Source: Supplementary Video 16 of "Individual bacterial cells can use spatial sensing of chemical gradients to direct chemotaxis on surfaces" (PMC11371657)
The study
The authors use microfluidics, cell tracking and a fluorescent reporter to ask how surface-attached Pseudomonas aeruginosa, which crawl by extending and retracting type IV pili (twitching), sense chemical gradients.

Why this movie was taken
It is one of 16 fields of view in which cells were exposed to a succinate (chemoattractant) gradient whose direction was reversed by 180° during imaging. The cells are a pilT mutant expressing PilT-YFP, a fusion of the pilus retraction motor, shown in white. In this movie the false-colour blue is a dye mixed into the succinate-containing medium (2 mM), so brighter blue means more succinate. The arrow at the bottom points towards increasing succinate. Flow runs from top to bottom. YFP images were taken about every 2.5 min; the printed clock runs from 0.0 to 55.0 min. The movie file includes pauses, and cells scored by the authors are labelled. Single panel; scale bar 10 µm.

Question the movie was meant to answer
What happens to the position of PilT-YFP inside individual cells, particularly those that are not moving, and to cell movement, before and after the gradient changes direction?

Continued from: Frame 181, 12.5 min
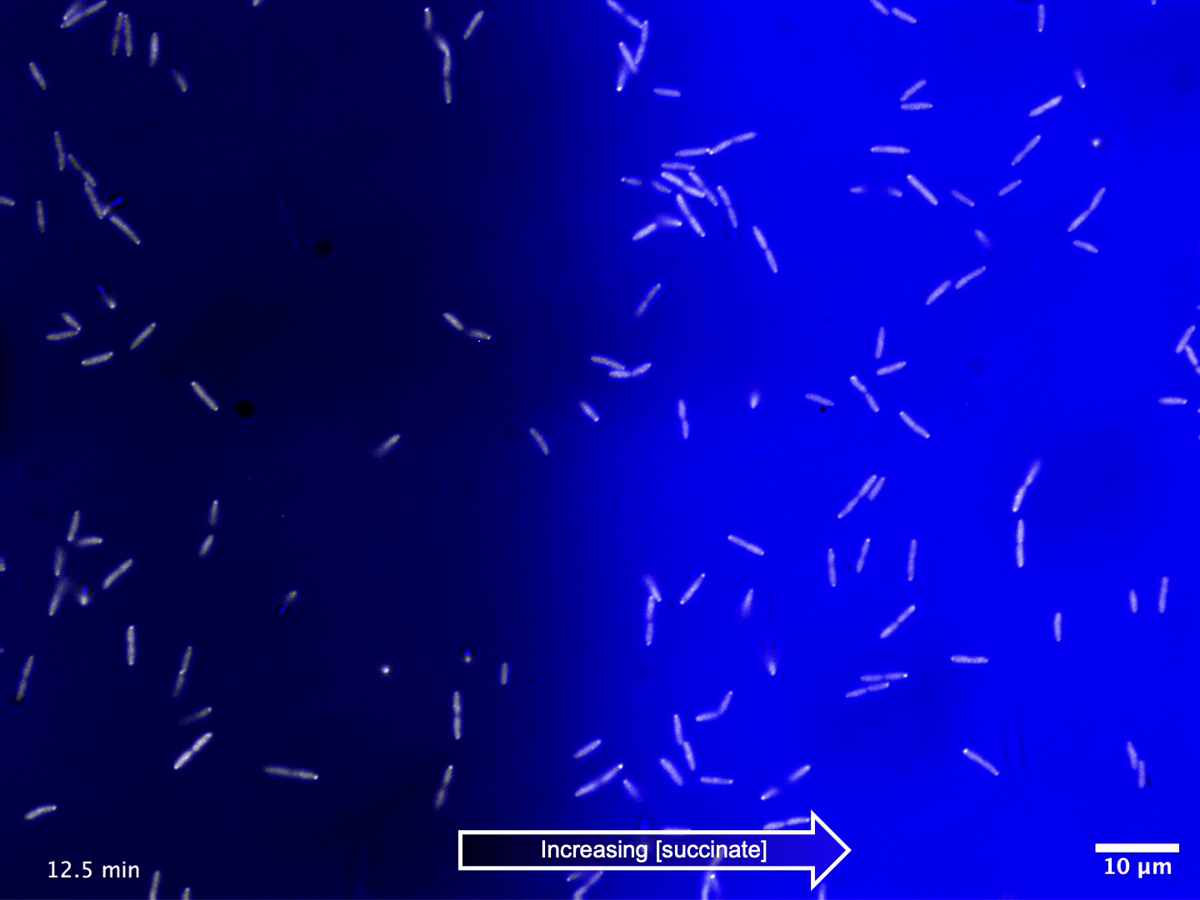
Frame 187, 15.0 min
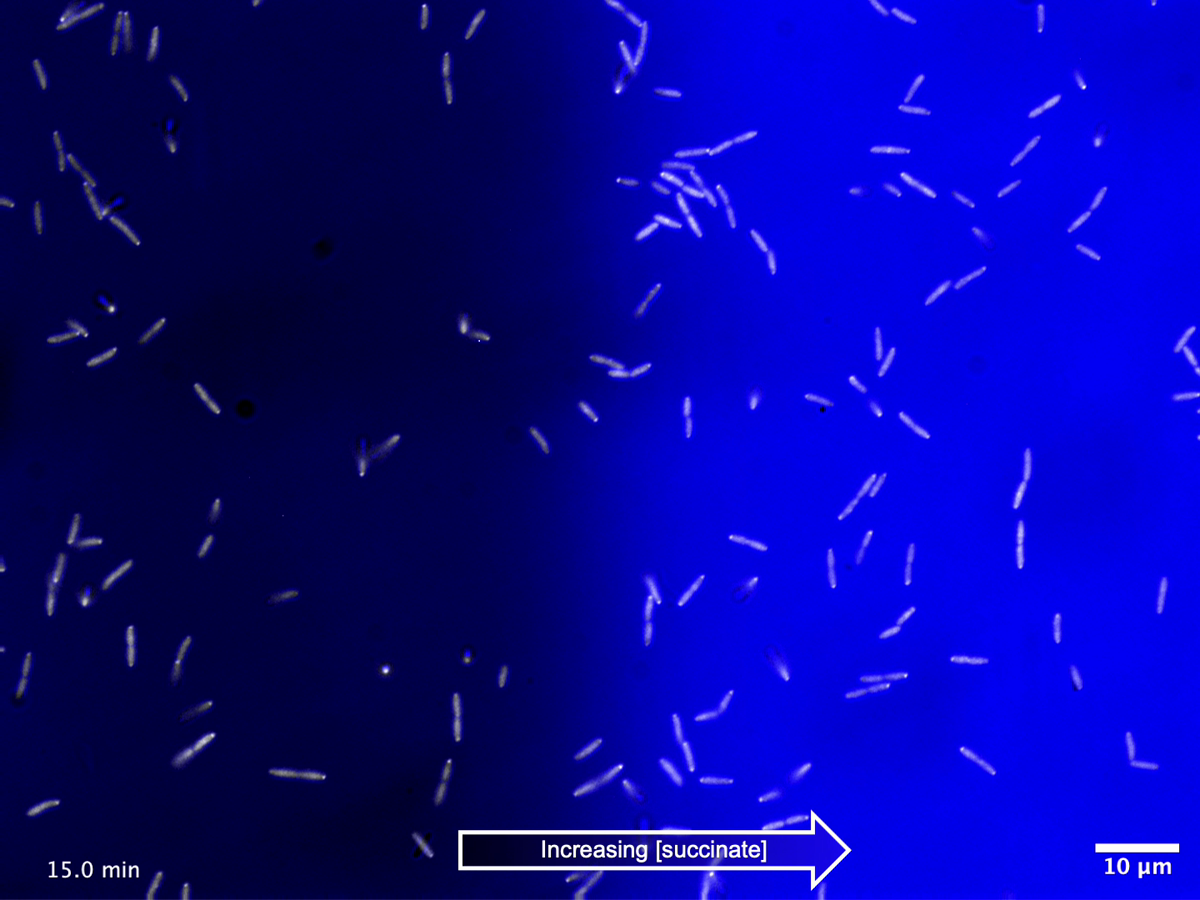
Attachment and division again reshape the population more than crawling does, with succinate still in its original direction. On the succinate-rich side, one dividing rod breaks its straight line into two angled daughters, and another pair swings into an L. Daughters probably pivot once the link between them weakens, driven by growth, flow or their own pili. Lifting remains reversible: a tilted dye-poor cell now lies nearly flat, while the upstream daughter of a recently separated pair tips off the surface. New cells appear on the dye-poor side, most likely by landing from the flow.

The long dye-poor rod creeps roughly another 0.7 µm up-gradient, its PilT-YFP spot still at the leading pole. This persistence strengthens the association between motor position and travel in that cell. Other rods on the dye-poor side hint at the same polarity: of 11 lying mostly along the gradient, eight are clearly brighter at the up-gradient pole and none at the other. The rest of the field is mixed, and tilt or focus can brighten one end, so this is not yet a population-wide response to succinate.

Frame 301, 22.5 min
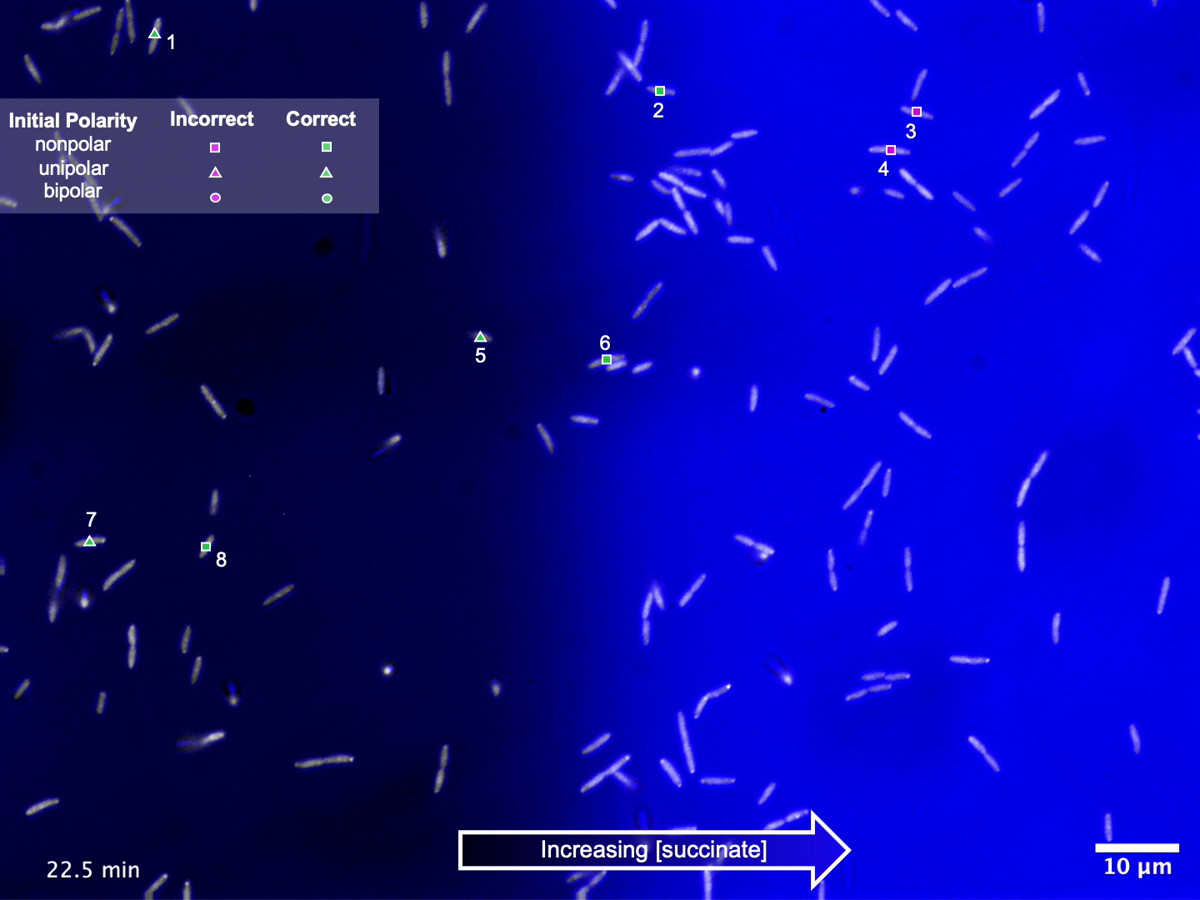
Division and detachment keep thinning sibling pairs while succinate still rises in its original direction. On the dye-poor side, cells 5 and 7 each outlast a tilted or crosswise partner that has gone, probably swept off by flow, and another constricted rod separates into two daughters. On the succinate-rich side, several pairs also shrink to one cell.

The long dye-poor rod keeps crawling, covering about 3 µm up-gradient and partly upstream, so pili are probably pulling it rather than flow pushing it. It travels while constricted, so division does not stop motility.

The authors now mark eight cells, five initially nonpolar for PilT-YFP and three unipolar. Most lie along the gradient, where their poles differ most in succinate. "Correct" probably means that PilT-YFP later gathers at the pole facing the new gradient; that outcome is not yet visible, and the symbols partly hide the cells. Cells 3 and 4, the "incorrect" ones, both sit in high succinate.

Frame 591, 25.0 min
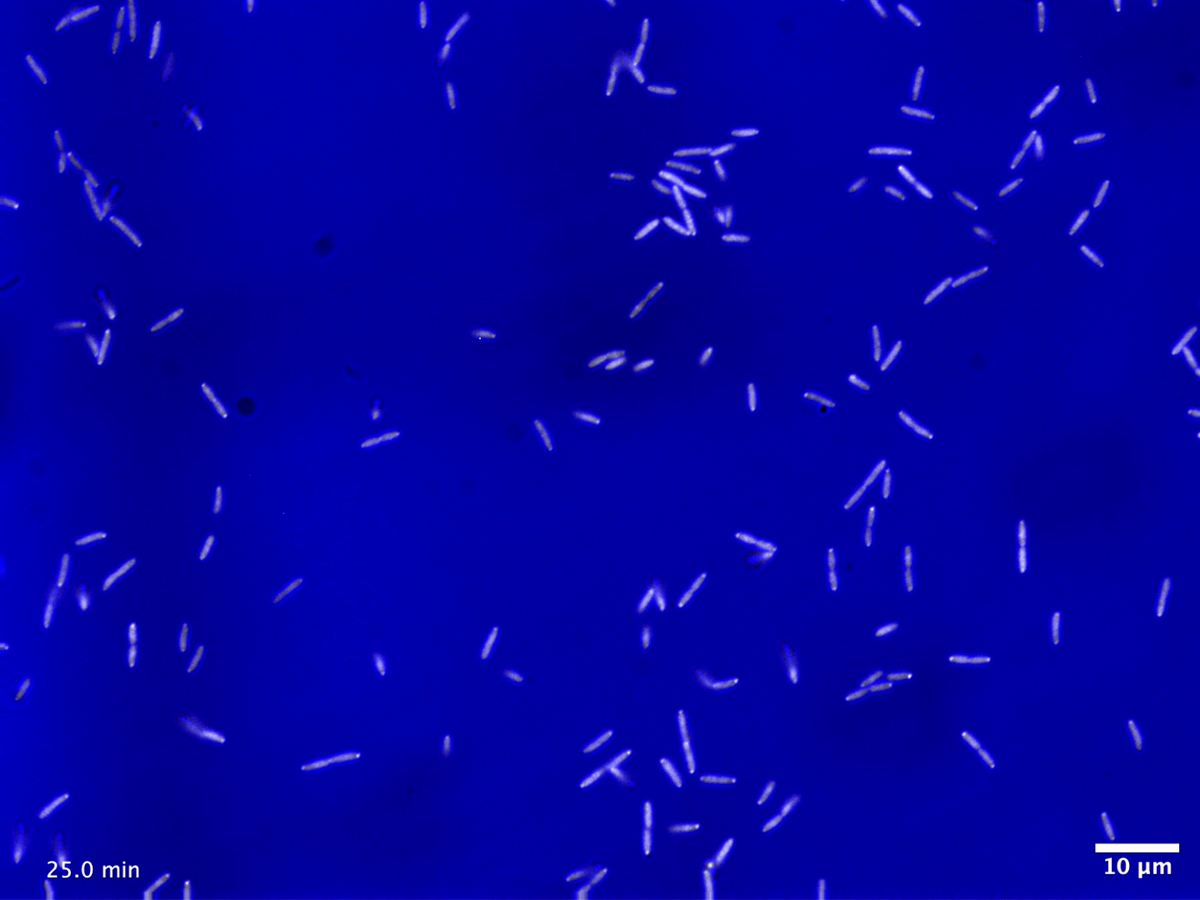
The reversal has begun, but the cells are caught in its changeover: succinate is now nearly even across the field, only slightly richer at the far edge of the formerly poor side, so most cells' poles differ far less than before. Instead, the stationary cells get opposite changes over time, with succinate rising on the formerly poor side and falling on the rich side. If cells compared succinate over time, the two sides should respond differently; if they compare along their bodies, both should later polarise toward the same new source.

All eight marked cells remain near their previous positions, so they are still usable tests. The motor still reflects the old gradient on the formerly poor side: of 13 rods lying mostly along it, seven are brighter at the old up-gradient pole and two at the other, while the field as a whole is mixed. The long rod creeps about 0.7 µm onward with its leading spot retained, so loss of the gradient has not yet reversed it.

Attachment keeps turning over. A tilted rod beside the old steep zone lies flat, while several cells, including a large dividing rod on the formerly rich side, are gone, perhaps swept off by flow.

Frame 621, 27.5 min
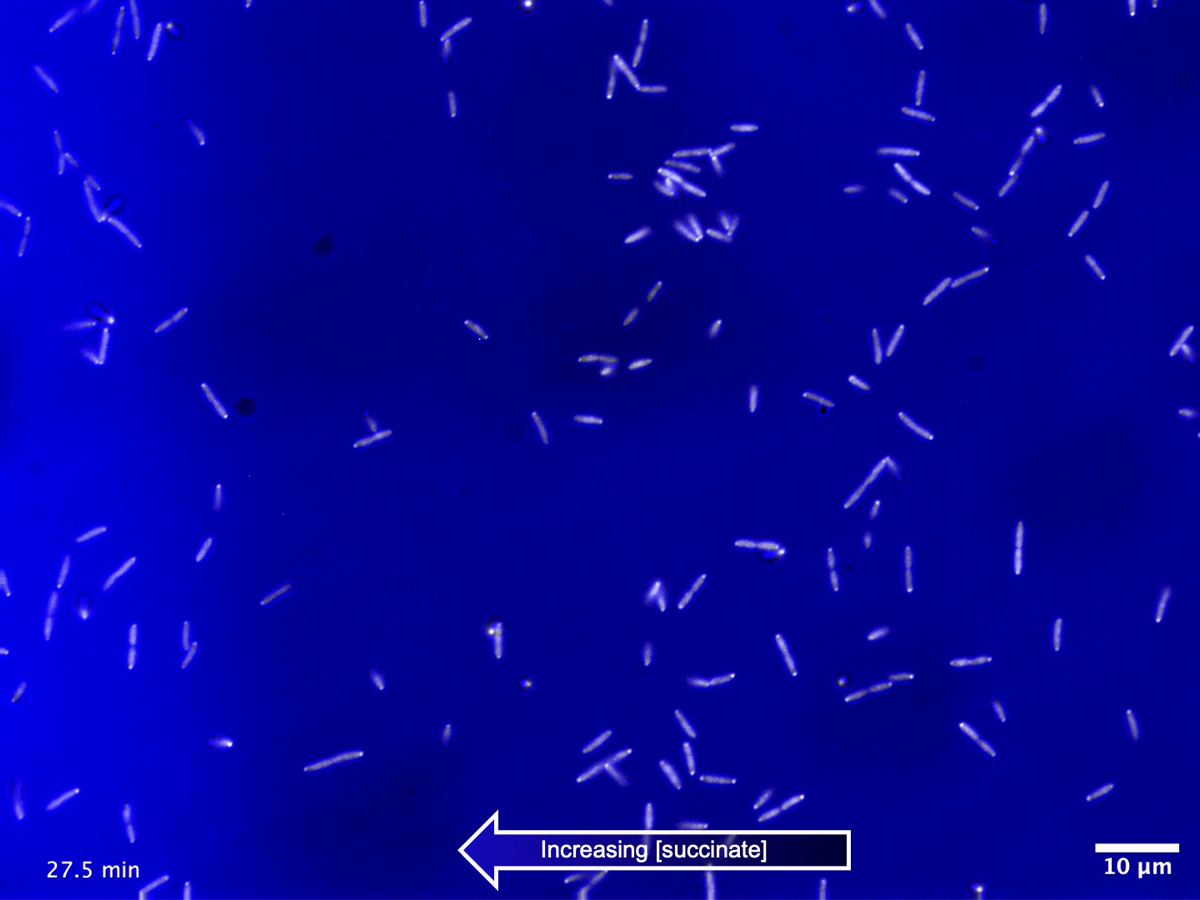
Succinate now rises in the opposite direction, so stationary cells have their other pole facing the source. The steep zone has formed through the formerly poor side, and cells beyond it sit in low, nearly even dye with weak differences between poles. Cells also received a rise in succinate near the new source and a fall on the formerly rich side.

PilT-YFP begins to change in single cells, not yet in the group. Marked cell 5, whose spot faced the old source, now lies flat with a spot at its source-facing pole too, although its earlier tilt may have hidden that pole. Cell 6 shows a source-facing spot, while cell 4's spot at the opposite pole sharpens. On the formerly poor side, eight of 13 rods lying mostly along the gradient are still brighter at the pole facing away, and three at the source-facing one, so most motors have yet to move.

Travel matches these spots: cell 6 shifts about 1 µm toward the source and cell 4 about 1 µm away. One rod near the steep zone retraces about 1.5 µm toward the source after moving the other way. The long rod inches about 0.4 µm onward, now down-gradient, its leading spot retained. A mid-field rod separates into two daughters, so growth continues.

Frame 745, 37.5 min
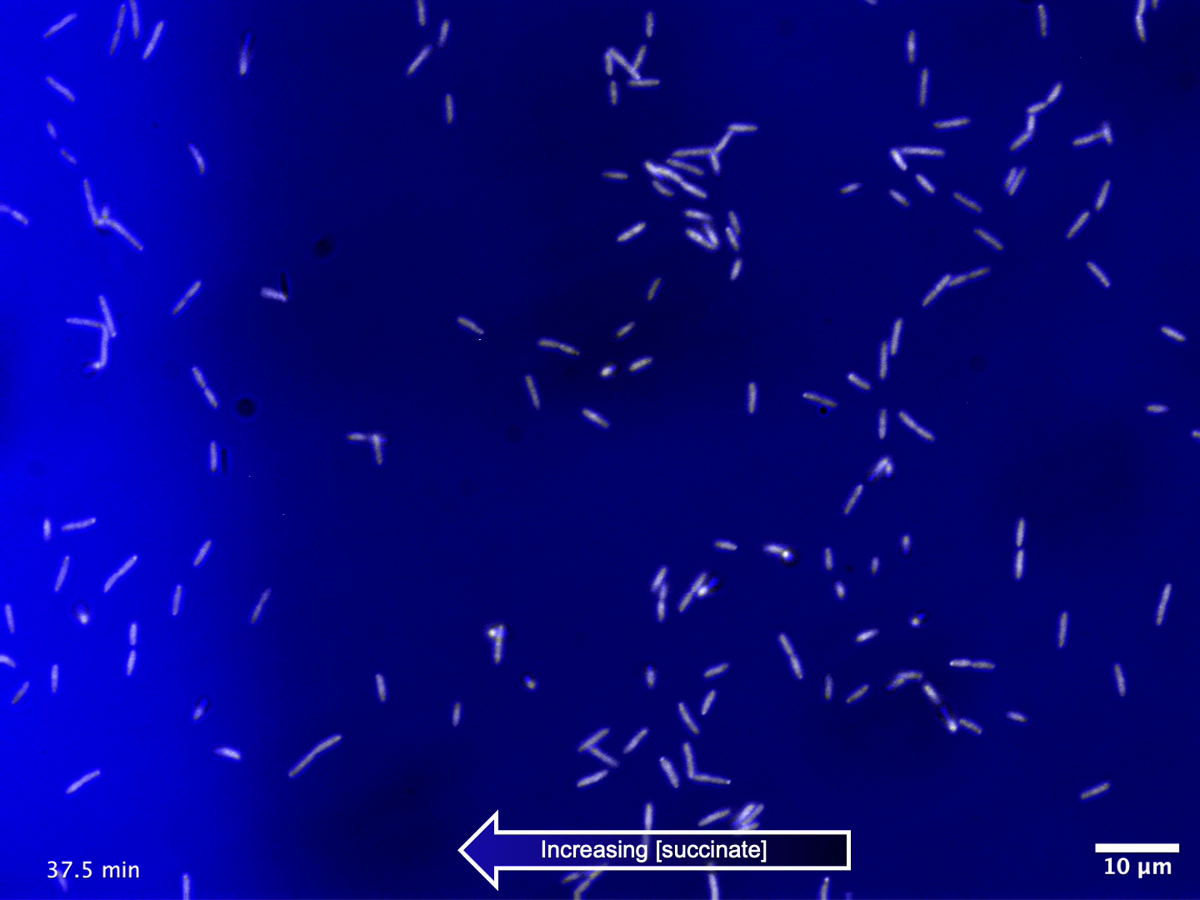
Some cells now move their retraction motor to the pole facing the new source. By 30.0 min the long rod that had crawled toward the old source has lost the bright spot at its old leading pole, gained one at the source-facing pole, and backed about 1.5 µm toward the source; it covers about 2.5 µm by 37.5 min. Marked cell 7, at the edge of the steep zone, also carries its spot at the source-facing pole at 30.0 and 32.5 min while shifting only about 1 µm. Succinate around it was already steady after the earlier rise, which suits a comparison along its body, though a delayed response remains possible. The change is temporary: its brighter spot is at the far pole again by 37.5 min.

Motor position and travel agree in other marked cells. Cell 6 crawls about 5 µm toward the source, while the "incorrect" cells 3 and 4 crawl about 3 to 4 µm away from it. Upstream climbing continues in both directions along the gradient.

The gradient sharpens because the far side loses succinate while the source side holds its level. The field shows no common polar switch, but spots soften from 35.0 min, probably through focus, so later fading cannot be read as motor loss. Rods also keep dividing.

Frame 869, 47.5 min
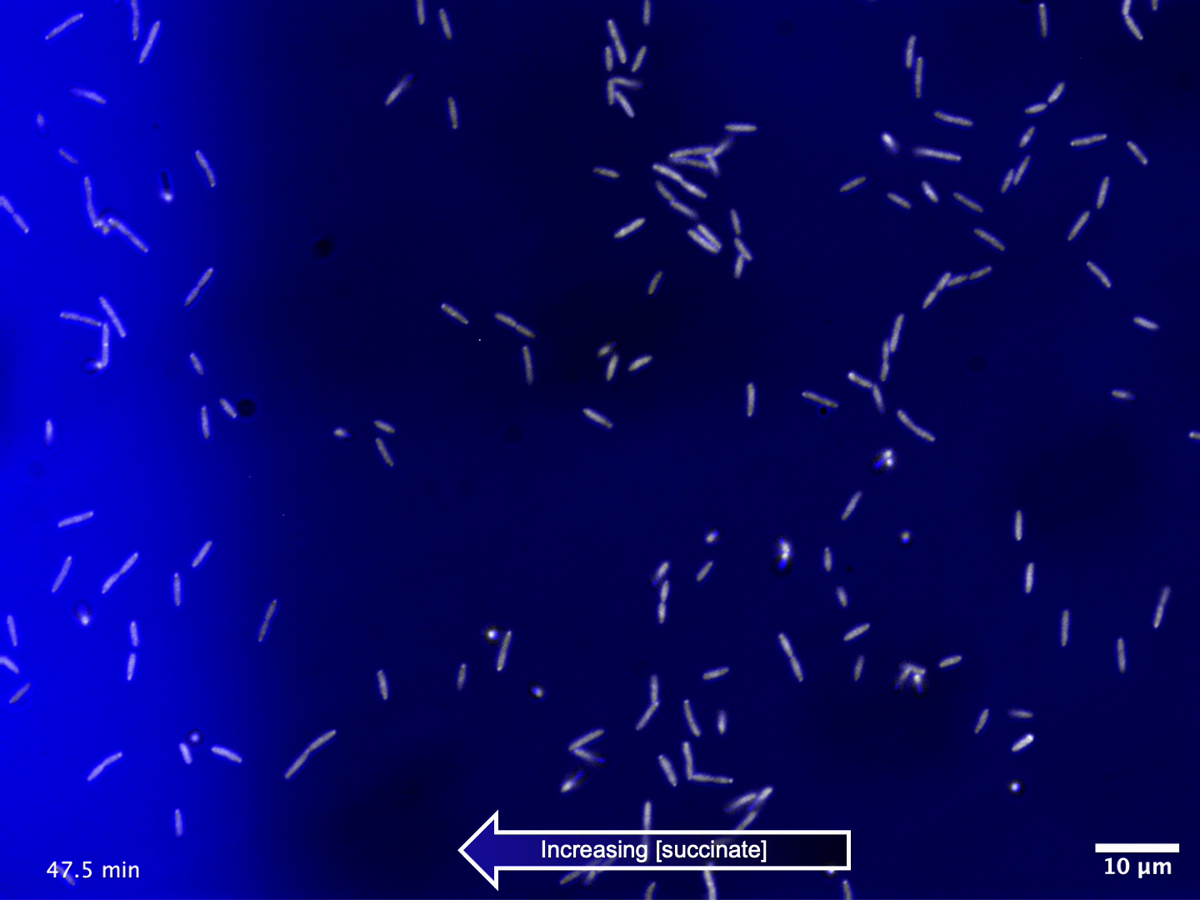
Crawling is now more sustained, under a reversed gradient that keeps its direction while the far side still slowly loses succinate. At the foot of the steep zone, one short rod climbs about 4 µm upstream over several steps, so pili are probably pulling it against the flow, mostly across the gradient. Beyond the steep zone, several rods move roughly 2 to 6 µm toward the source, partly upstream, while neighbours stay fixed, which rules out drift of the field. They include cells 5 and 6, both scored "correct", and cell 6 keeps up a run that began soon after the reversal. That may be the start of a bias, but another rod in high succinate moves about 3 to 4 µm away from the source.

A constricted rod at the steep zone divides, and its daughters part in opposite directions, only one roughly source-ward; growth, flow or their own pili could separate them.

PilT-YFP spots remain nearly as soft as at 37.5 min, probably because focus has not recovered, so weak or paired spots say little about where the motor sits. Stationary cells still show no clear common switch toward the new source.

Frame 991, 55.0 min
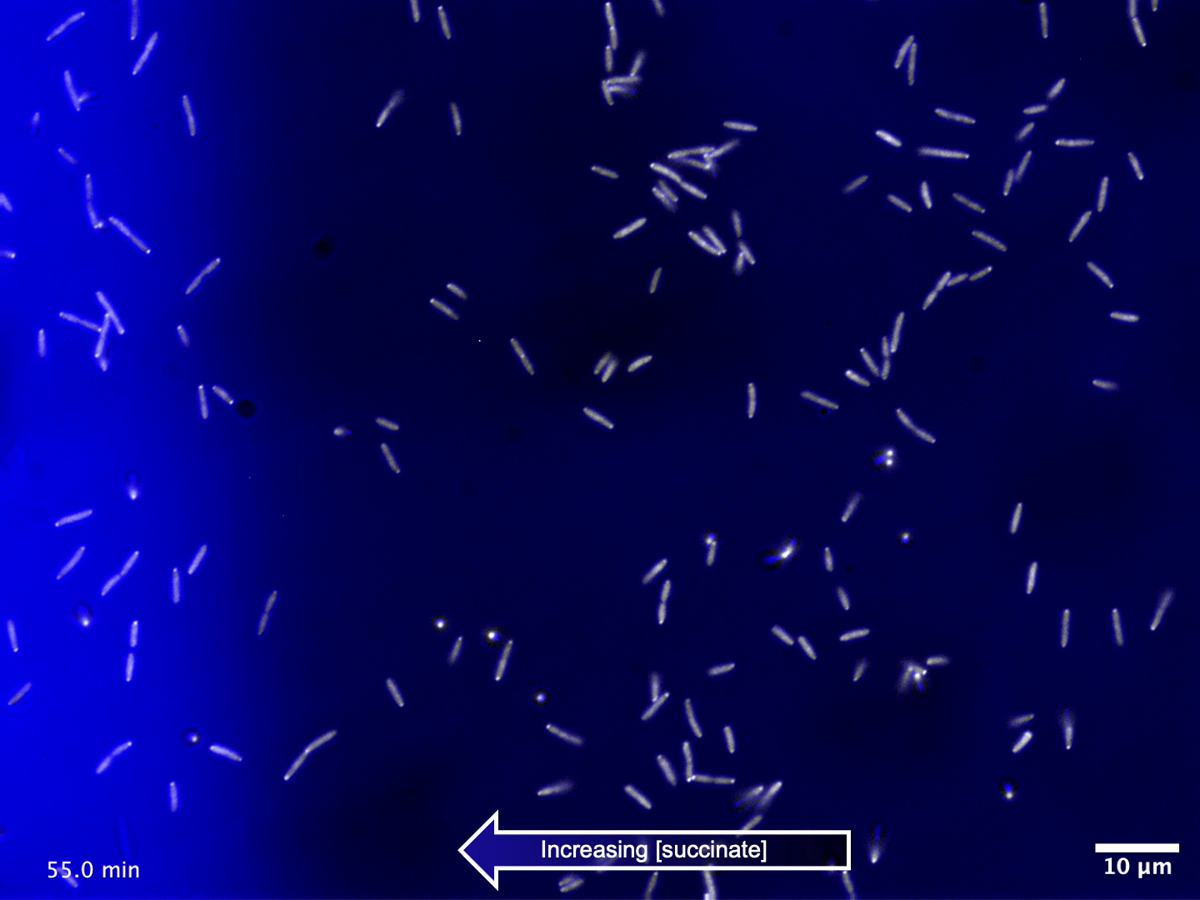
Twitching persists under the steady reversed gradient, but it follows two directions. Along the steep zone, one rod climbs about 6 µm upstream, and several shorter rods climb 2 to 4 µm, mostly across the gradient. In other work, flow swings anchored rods downstream of their attachment point, so they twitch upstream (PMC6787227). That could explain these paths without chemotaxis. On the far, succinate-poor side, three rods creep about 2 to 3 µm toward the source while neighbours stay fixed. Among all cells that could be followed, 11 travel more than 1 µm toward the source and four away, so a weak bias is more likely than before.

The long rod that reversed at 30.0 min now stays in place, and its source-facing PilT-YFP spot, indistinct since 35.0 min, is clear again by 55.0 min. Focus also sharpens over these minutes, so the motor may never have left that pole. Other stationary rods keep spots at both poles or the far one, with no field-wide switch at the end.

Cells still come and go beside the steep zone: a short rod vanishes by 50.0 min, and a longer rod lying downstream of it is gone by 55.0 min, probably lost to flow. A long mid-field rod separates into two daughters.

